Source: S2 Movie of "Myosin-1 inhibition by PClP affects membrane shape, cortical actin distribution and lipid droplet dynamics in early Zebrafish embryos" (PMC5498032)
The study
The authors treat living 1- to 8-cell zebrafish embryos with pentachloropseudilin (PClP, 2.5 µM), an inhibitor of myosin-1, a motor that can link membrane to actin. They compare it with blebbistatin (100 µM), an inhibitor of myosin-2, and with carrier-treated controls, looking at cell shape, division, cortical actin and lipid droplets.

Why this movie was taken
It compares the three conditions from above, complementing a side-view movie. Three stacked panels, labelled in the frames: control (top), blebbistatin ("Bbi", middle), PClP (bottom). Embryos are held in low-melting agarose; drugs were added as the first cleavage furrow was forming, about 30–40 min after fertilization. Imaging is transmitted light, with no fluorescent marker. The line across each panel at the start is the first cleavage furrow; the cortical region of these embryos also contains lipid droplets. The printed clock runs 0 to 51 min; the caption gives one image per 10 s, but this file has only 123 frames, about 25 s apart. Scale bar 50 µm.

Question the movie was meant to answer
How do the first furrow and the lipid droplets around it behave over time in each condition?

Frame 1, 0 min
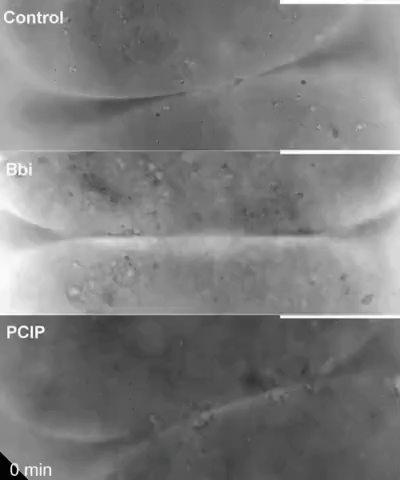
Each panel shows the first two blastomeres of a zebrafish embryo, probably seen from above the animal pole, as the cytoplasmic cap divides over an uncleaved yolk. In zebrafish generally, an actin-rich furrow forms between the separating chromosome sets and extends outward and down. Myosin-2 is thought to help organise and tension that cortex, while added membrane and cell–cell adhesion turn the groove into a stable partition. Myosin-1 could tether membrane to cortical actin, so losing it might alter membrane tension, furrow stability or cortical flow. Lipid droplets in the cortical cytoplasm serve as unlabelled tracers of that flow.

In all three embryos the furrow has already been laid down, so the drugs will test its deepening and maintenance rather than its initiation. The blastomeres meet along a narrow midline and round away from each other at its ends, leaving wedge-shaped gaps. The control carries sparse, scattered granules, probably droplets. The blastomeres under blebbistatin hold more of them, some in clusters, beside a straight furrow with a bright border. In the PClP embryo, several clumps already sit on the furrow itself. With one embryo per condition and drug just added, these differences may reflect embryo variation, focus or stage, so this frame serves as the baseline.

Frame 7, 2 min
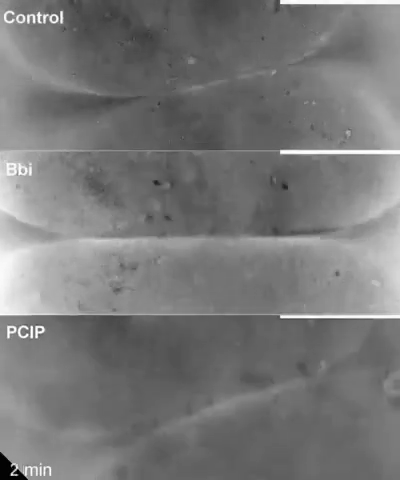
In the control, the two blastomeres are probably beginning to close against each other. The dark gaps flanking their midline contact retreat outward on both sides over the second minute, and a longer thin, bright border replaces them. This fits adhesion and new membrane turning the groove into a partition, though a slight focus change could contribute. The nearby granules stay sparse, with no sustained stream toward the furrow.

Under blebbistatin, the blastomeres keep a straight, continuous furrow, so two minutes of treatment has not made it regress; the drug may not yet have fully acted. Many of the granules beside it fade over successive frames while a few dark ones sharpen, so droplets may be moving in depth as well as sideways.

The PClP embryo retains its furrow too. Its clumps vanish in a single step as the whole panel softens, which points to refocusing rather than droplet dispersal. Neither inhibitor has yet produced a clear furrow defect.

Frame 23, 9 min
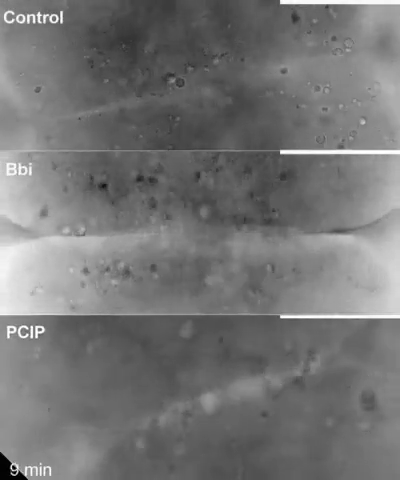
The control blastomeres close against each other. The wedges between them shrink from about 4 min, first near the midline contact and then outward, and are almost gone by 9 min, while the groove becomes a faint, thin line, as expected if it is maturing into an adhesive partition. More droplets come into view, some as sharp rings, in both blastomeres. They are mobile: only about a quarter to a third can be found in place after 50 s, yet they are no denser at the furrow than elsewhere.

Under blebbistatin, the outer wedges narrow at first but stay open, so the cells do not zip shut as the control cells do. In other zebrafish work, moving adhesion components to the maturing furrow depends on myosin-2 (PMC2686166), so this is where its inhibition should show. The border also dims and blurs at its centre from about 7 min, perhaps a weakened partition or overlying cytoplasm.

The PClP blastomeres close their wedges nearly as the control does. Their furrow, still a mostly smooth line at 7 min with a few granules beside it, becomes broad and lumpy by 9 min as granules and pale bodies appear along it. Droplets are probably collecting there, perhaps because membrane-actin coupling is weakened, though the line is still traceable.

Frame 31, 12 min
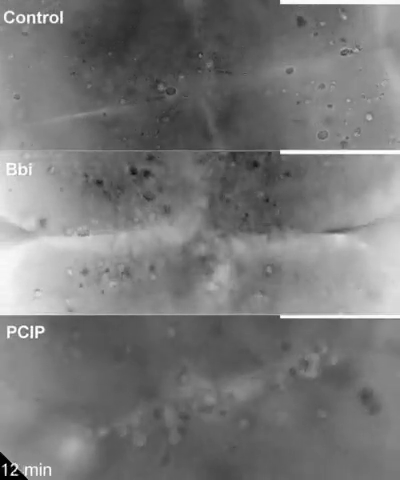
The control embryo is starting its second cleavage on schedule. A faint pale line crosses the first furrow roughly at right angles from about 11 min and sharpens by 12 min, as expected when the next spindles set up furrows perpendicular to the first. Its droplets quieten at the same time: about 70% are now found in place after 50 s, roughly double the earlier share, and many look like round rings. This matches a known cycle in which zebrafish droplets stop remodelling as a furrow forms and become round and less motile (PMC4650301).

The blebbistatin embryo also develops a crosswise boundary at its centre. A pale patch brightens in one blastomere from about 10 min, then a light-dark edge sharpens across the other, probably a second furrow being laid down. Its droplets quieten too, so cell-cycle timing, furrow positioning and this droplet response seem to survive myosin-2 inhibition. The blur at the centre of the first furrow may partly be the new furrow forming; the outer furrow remains sharp.

In the PClP embryo, no clear second furrow is visible. The line of the first furrow breaks into separate pale patches while the droplets along it spread into a wider, irregular band, consistent with continued accumulation as the partition loses its edge, though focus could contribute.

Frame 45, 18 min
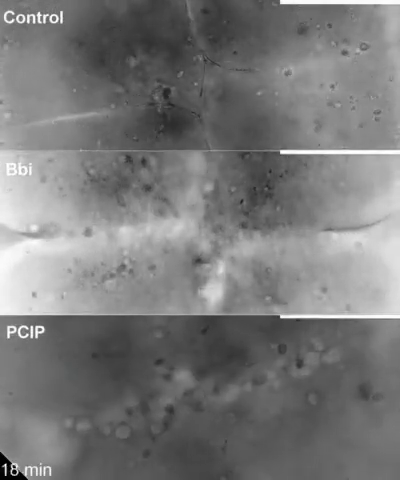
The control embryo completes its second cleavage into four well-sealed blastomeres. From about 14 min, thin, sharp borders appear around its centre, and by 18 min they join in two offset three-way junctions, linked by a contact about 23 µm long between one diagonal pair of cells. That arrangement suggests adhesive, tensioned membranes packing the cells together. Most droplets stay round and nearly stationary while this furrow forms, scattered apart from a small group beside the first partition, and start to loosen only towards 18 min.

The blebbistatin embryo keeps its crosswise boundary, which looks ragged and pale from 14 min and then barely changes. The first furrow shows as a diffuse band with crisp ends. Incomplete tightening without myosin-2 is one explanation, but a focus change around 14 min blurs the centre, so these frames cannot show that the second furrow has failed. The outer wedges remain open, which the control's do not.

In the PClP embryo, droplets now form a chain of larger, well-resolved bodies along the first furrow, and no continuous border can be followed between them. The partition may be regressing, or the droplets may hide it. They may be growing or fusing, but no fusion is visible, and part of their gain in size came in one step with a refocus near 14 min. No clear second furrow is seen.

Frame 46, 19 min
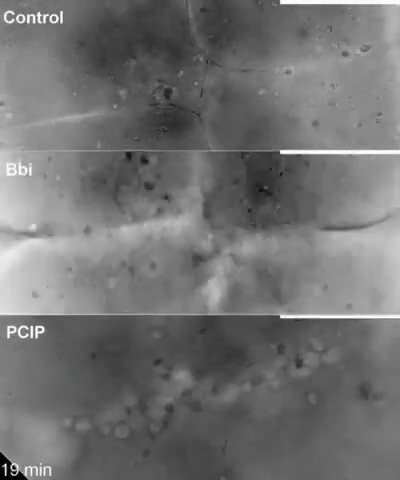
The blastomeres under blebbistatin still hold a boundary along much of the first furrow. On one side of the centre, the diffuse band now has a cleaner light-dark edge running toward the crosswise boundary, and the crisp outer ends persist. At the same time this whole panel dims in one step and many small droplets in the cells on both sides fade, including the cluster beside the furrow, while a few larger dark bodies sharpen. So many changes at once in under half a minute fit a shift in focal depth better than droplet dispersal or furrow repair. Much of the diffuse look of the first furrow was therefore optical. The second furrow remains ragged in this plane, and its state is still open.

The control blastomeres keep their offset three-way junctions, with only small droplet changes. The PClP embryo barely changes: its droplet chain stays in place along the first furrow, suggesting the droplets are retained there rather than passing through.

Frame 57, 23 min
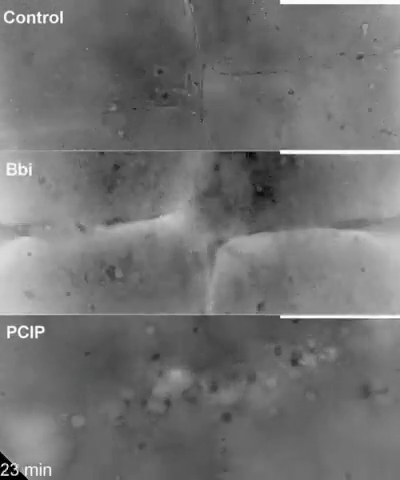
The blebbistatin embryo has completed much of its second cleavage. At about 20 min, between one image and the next, its ragged centre resolves into smooth borders outlining four blastomeres, with a clean crosswise boundary between the two cells on one side. Such abrupt sharpening is probably refocusing onto furrows that were already there. The cells still differ from the control: a narrow slot separates those two cells, by 22-23 min one blastomere's corner stands out as a rounded, bright edge, and the centre stays broad and pale. Weaker cortical tension or adhesion may be leaving them loosely packed. A short row of droplets along the first furrow fades after 22 min, perhaps by leaving focus.

The control droplets turn mobile again once cleavage is complete. Fewer than a third can be found in place after 50 s, against about 70% during cleavage, and round rings give way to smaller, irregular granules. This is what the known active state looks like (PMC4650301), although focus also drifts as the contacts fade into thinner lines.

In the PClP embryo, the droplets do not join in: over 90% stay in place. They remain clustered along the first furrow, with some outermost pale bodies fading. Without myosin-1 activity they may be trapped or cut off from the motion that stirs control droplets. There is no clear second furrow.

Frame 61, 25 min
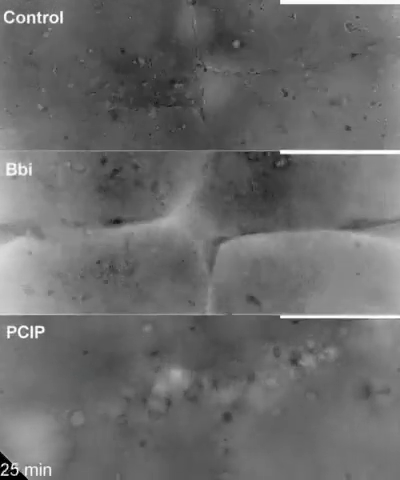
The blastomeres under blebbistatin are drawing apart where their corners meet. A narrow dark cleft between the two cells on one side widens steadily into a triangular gap over about a minute and a half, while across the first furrow a neighbour's corner becomes more rounded beside the pale centre. This gradual change supports the loose packing I suggested at 23 min better than refocusing does. With myosin-2 inhibited, the contacts are probably not pulled tight or sealed, although cells also round up as they prepare to divide.

The control blastomeres stay closed around their offset junctions. Many small granules come into view at about 24 min in the same step in which the whole panel dims, so a focal shift explains their appearance better than droplets rising to the cortex. They are still in the mobile state: most have moved or changed shape too much to be recognised 50 s later. They spread through the cells rather than lining the old partition.

In the PClP embryo, the droplet cluster hardly moves, so the contrast with the restless control droplets continues and the droplets seem held along the first furrow. No second furrow is evident.

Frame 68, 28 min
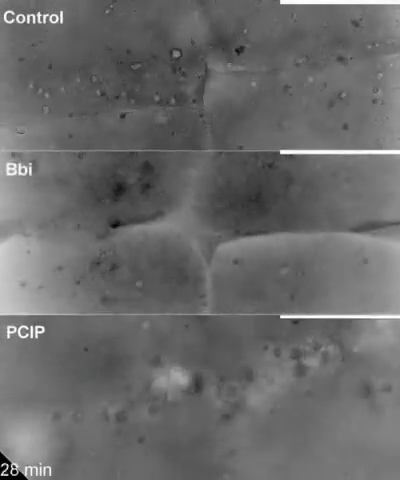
The blastomeres under blebbistatin keep rounding away from each other at their shared corner. The narrow cleft seen at 25 min becomes a broader, shallower triangle as the cell beside it curves its corner away, while its deep tip narrows to a pale line between the two cells. A dark cleft along the first furrow on the other side of the centre also lengthens. Rounding at the corners while contact persists elsewhere fits weak, poorly tensioned adhesion rather than loss of the partitions. In one blastomere, scattered dark granules gather over about two minutes into a few blurred clumps, possibly droplets clustering locally, though defocus adds to the effect.

The control droplets settle down again. Twice to three times as many can be found in place after 50 s as at 25 min, and several become clear round rings. In zebrafish this quiet state overlaps furrow formation (PMC4650301), so third cleavage is probably beginning, with its furrows outside this narrow field. The cells keep tight contacts, and the central contact, about 17 µm long, shows as a sharp line.

In the PClP embryo, individual droplets shift slightly or change contrast, but the accumulation stays along the first furrow, as it did through the control's mobile phase.

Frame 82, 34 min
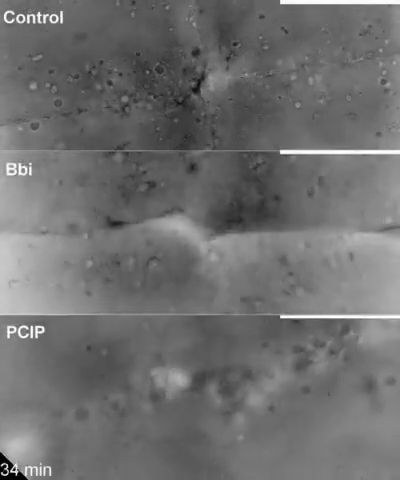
The blastomeres under blebbistatin close up again. The triangular cleft at their shared corner shrinks from about 29 min and is nearly gone by 32 min, as the corner beside it fills in and a broad bright slope forms next to the first furrow. The outer groove at one end of that furrow, open since the start, also flattens to a line by about 32 min; the other end narrows but stays dark. The opening was therefore reversible, and cell-cycle-linked rounding and relaxation, known in other cleaving embryos, may explain much of it. The pale line between the two cells beside the cleft fades, meaning their partition has either regressed or left focus. The first-furrow boundary clearly persists.

The control embryo shows many more droplets around its central contact, mainly in one cell, and others bead along the partitions. Most are now stationary, so they have probably come up into view rather than streamed in sideways. The central contact becomes dark, ragged and shorter, a sign that the four cells are shifting their packing.

In the PClP embryo, droplets beside the pale body merge visually into a dark, irregular cluster, still held along the first furrow; actual fusion cannot be resolved. Spots remain several times denser along this track than elsewhere, against less than twofold in the control.

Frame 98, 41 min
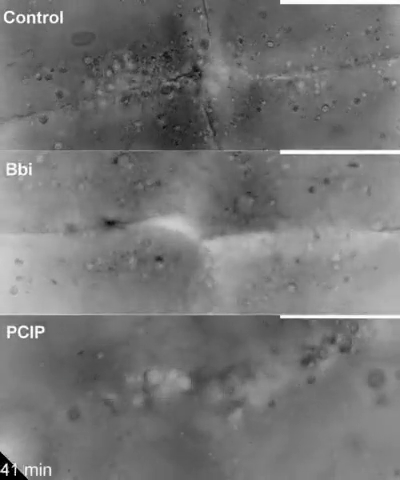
The control blastomeres bring their four corners together. The two halves of the first partition, offset by about 17 µm at 28 min, now meet the second partition almost opposite each other, so the contact between one diagonal pair has shrunk to a few micrometres. Such shortening of a contact is usually driven by tension in other tissues; here the cause is not reported. The second-cleavage partitions sharpen into thin, dark lines from about 37 min. From about 39 min, droplets crowd both sides of the first partition in one half of the embryo. Some 75-90% of droplets are found in place after 50 s, the quietest spell yet, so the growing number is better explained by droplets surfacing or entering focus than by sideways flow. Furrow-side droplets are not unique to PClP; their early, persistent clumping is the clearer difference.

Under blebbistatin, the blastomeres hold the rounded corner and bright slope with little movement, and their droplets are equally quiet and scattered. The last open end of the outer groove closes to a line by about 39 min. A clearer light-dark step between the two cells below that corner makes regression of their partition, which I raised at 34 min, less likely.

In the PClP embryo, the pale body resolves into several rounded lobes, perhaps clustered droplets, as the neighbouring dark cluster fades. Droplets at one end form a tighter chain, still without a clear second furrow.

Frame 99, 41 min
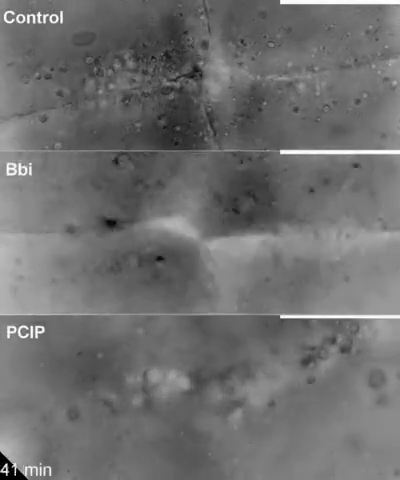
The blastomeres under blebbistatin probably did not move in this interval of under half a minute; the focal plane shifted instead. Small droplets fade together in all the cells, while the two darkest bodies, one on the first furrow and one in the cell beside it, become more compact and stay in place. Droplet transport would not empty every cell at once.

The new plane shows more of the cell shape. The rounded corner cell now has a curved flank running away from the first furrow, and a broad pale strip separates it from its neighbour. The second-cleavage boundary therefore persists there, probably as a wide groove rather than a tightly sealed contact, which further weakens the regression I raised at 34 min. Looser packing with myosin-2 inhibited remains plausible.

The control partitions hold, with droplets jostling locally and still crowded along one half of the first partition. In the PClP embryo, the lobed body and droplet chain stay put, consistent with retention along the furrow.

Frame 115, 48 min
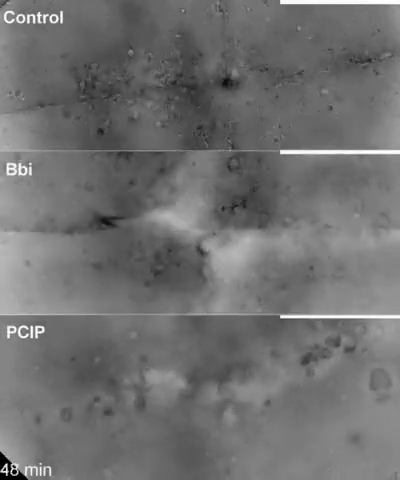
The control droplets become mobile again. From about 42 min the share found in place after 50 s falls from over 80% to about 10-30%, and round rings give way to fine, irregular granules. This repeats the change seen after second cleavage and matches the active state that follows furrow completion (PMC4650301), so it is not simply focus drift, though the second-cleavage lines also fade. Granules now bead along one half of the first partition from about 43 min, and a dark row marks the other half by 48 min. A compact dark spot replaces the ragged central contact at the meeting point of the four cells. Its shift is mostly drift of the whole embryo, because the second partition moves with it.

Under blebbistatin, the droplets stay quiet until about 46 min, later than the control's. The blastomeres retain a broad pale region where they meet. Droplets sharpen abruptly by 42 min and blur again by 48 min, both probably refocusing, but the pale region persists through both, supporting loose central packing.

In the PClP embryo, nearly every droplet stays in place while the control's are in motion. The chain remains as distinct rounded bodies, and several more appear beside the lobed body, which loses its outlines. Continued accumulation or changing depth could explain this; there is still no clear second furrow.

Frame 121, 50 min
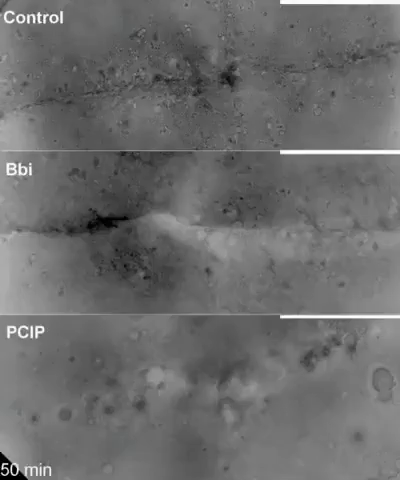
The blastomeres under blebbistatin are probably settling back against each other at their shared centre. Over about two minutes the pale strips along the second-cleavage groove dim and narrow, the sharp corner of one cell fades, and the first-furrow border becomes a thinner, more continuous line. This resembles the closure at 29-32 min and fits cyclic rounding and relaxation, though depth could contribute. The loose central packing I called persistent at 48 min is therefore partly reversible. Meanwhile the dark cleft on the first furrow roughly doubles in area into a thick wedge, perhaps a deepening local cleft or droplets collecting there, so furrow accumulation may not need full myosin-2 activity.

The control keeps its partition, beaded with granules along most of its length, and its dark central spot, while its droplets remain mobile. The PClP droplet chain stays along the furrow path, with no clear second furrow.

Fine granules sharpen in all three separate embryos at the last step, which suggests video encoding rather than droplet recruitment. The earlier abrupt changes struck one embryo at a time together with a step in its brightness, so those remain better explained by refocusing.

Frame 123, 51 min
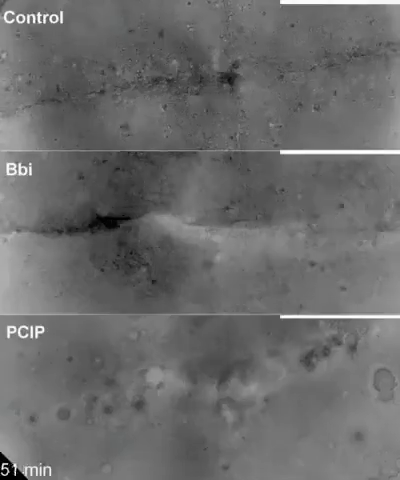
The blastomeres under blebbistatin probably continue settling together in this last half-minute or so. The pale region beside the first furrow dims and narrows a little further, while the boundary itself persists. The dark wedge stays in place as its ragged outer part smooths into a compact body with a straight edge. That slightly favours a local cleft or fold over a loose pile of droplets, although lost detail may contribute.

The control blastomeres hold their partition and dark central spot, and the PClP droplet chain stays put. Fine granules soften in the control and blebbistatin embryos together, which supports the encoding explanation and argues against droplet dispersal.

Across the movie, the first furrow persists as a boundary in the control and under blebbistatin, while under PClP only a track of droplets marks where it was. Control droplets alternate twice between quiet and mobile spells in step with cleavage. PClP droplets stop moving after about 16 min and never resume. This is consistent with myosin-1 helping both to maintain the furrow cortex and to let droplets move along it, though one embryo per condition cannot establish this. A missing second furrow under PClP remains unproven because focus and droplets may hide it.

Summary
The early zebrafish embryo divides its cytoplasmic cap without cutting the yolk. In general, an actin-rich furrow deepens, then added membrane and adhesion make it a partition. In the control, blastomeres close together by about 9 min, begin second cleavage at 11-12 min and form four cells by 18 min. The contact between one diagonal pair then shrinks from about 23 µm to a few micrometres by 41 min. Control droplets alternate between mobile (0-9, 19-26 and 42-50 min) and quiet, rounder spells (11-18 and 28-41 min), the active and inactive states linked to cleavage in earlier work (PMC4650301). Under blebbistatin, the first furrow persists and a second boundary appears from about 12 min, outlining four blastomeres by 20 min, but the outer grooves stay open until about 32-39 min. Their shared corner opens around 25 min and closes by 32 min. Under PClP, the blastomeres close nearly on time, but the smooth furrow becomes lumpy by 9 min. By 18 min its continuous line is no longer visible, leaving droplets along its path until 51 min. It may have regressed.

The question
The movie answers partly. The control furrow matures into a partition (9 and 18 min), and droplets line much of it only late (48 and 51 min). With blebbistatin, the furrow remains recognisable at 25, 41 and 51 min but closes up late; droplets are mostly scattered and still show quiet and mobile spells, though refocusing blurs their timing. With PClP, a clear furrow at 0 min gives way to a droplet chain by 18 min, and over 90% of spots then typically stay in place over 50 s, even while control droplets are mobile. Companion side views agree: the PClP groove flattens and its dividing line fades, droplets stop moving late, and blebbistatin leaves an open cleft. This suggests myosin-1 helps maintain the furrow and keep droplets mobile. One embryo per condition, changing focus, encoding artefacts and droplets obscuring the membrane prevent proof, and clumps were already present at 0 min. Third furrows do form under PClP in the side view, so the unseen second furrow here should not be read as division failure.

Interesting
1. PClP droplets hold their line after the furrow's edge disappears and miss both later mobile spells of the control. Remaining cortical actin, microtubules or buried membrane might trap them. I am fairly confident of the pattern, less so of its extent because this panel has lower contrast, and not of the cause. Imaging membrane, actin, microtubules and droplets together in 3D, with washout or myosin-1 depletion, would test this.

2. PClP droplets appear larger by 18 min, and away from the furrow a round body and its smaller neighbour, separate until about 50 min, look joined at 51 min. The joining coincides with the step when the video refreshes, so its timing is uncertain; overlap in depth is possible and confidence is low. Lipid dye and fast volumetric tracking would show whether volumes combine.

3. Blastomeres under blebbistatin open their shared corner and close it again within about 8 min, near the time an outer groove flattens. Cell-cycle rounding acting on weakly tensioned contacts could explain this. I am moderately sure of the movement, less of the cause. Membrane and chromosome markers in several embryos, with cell-cycle arrest and cadherin perturbation, would separate timing from adhesion.

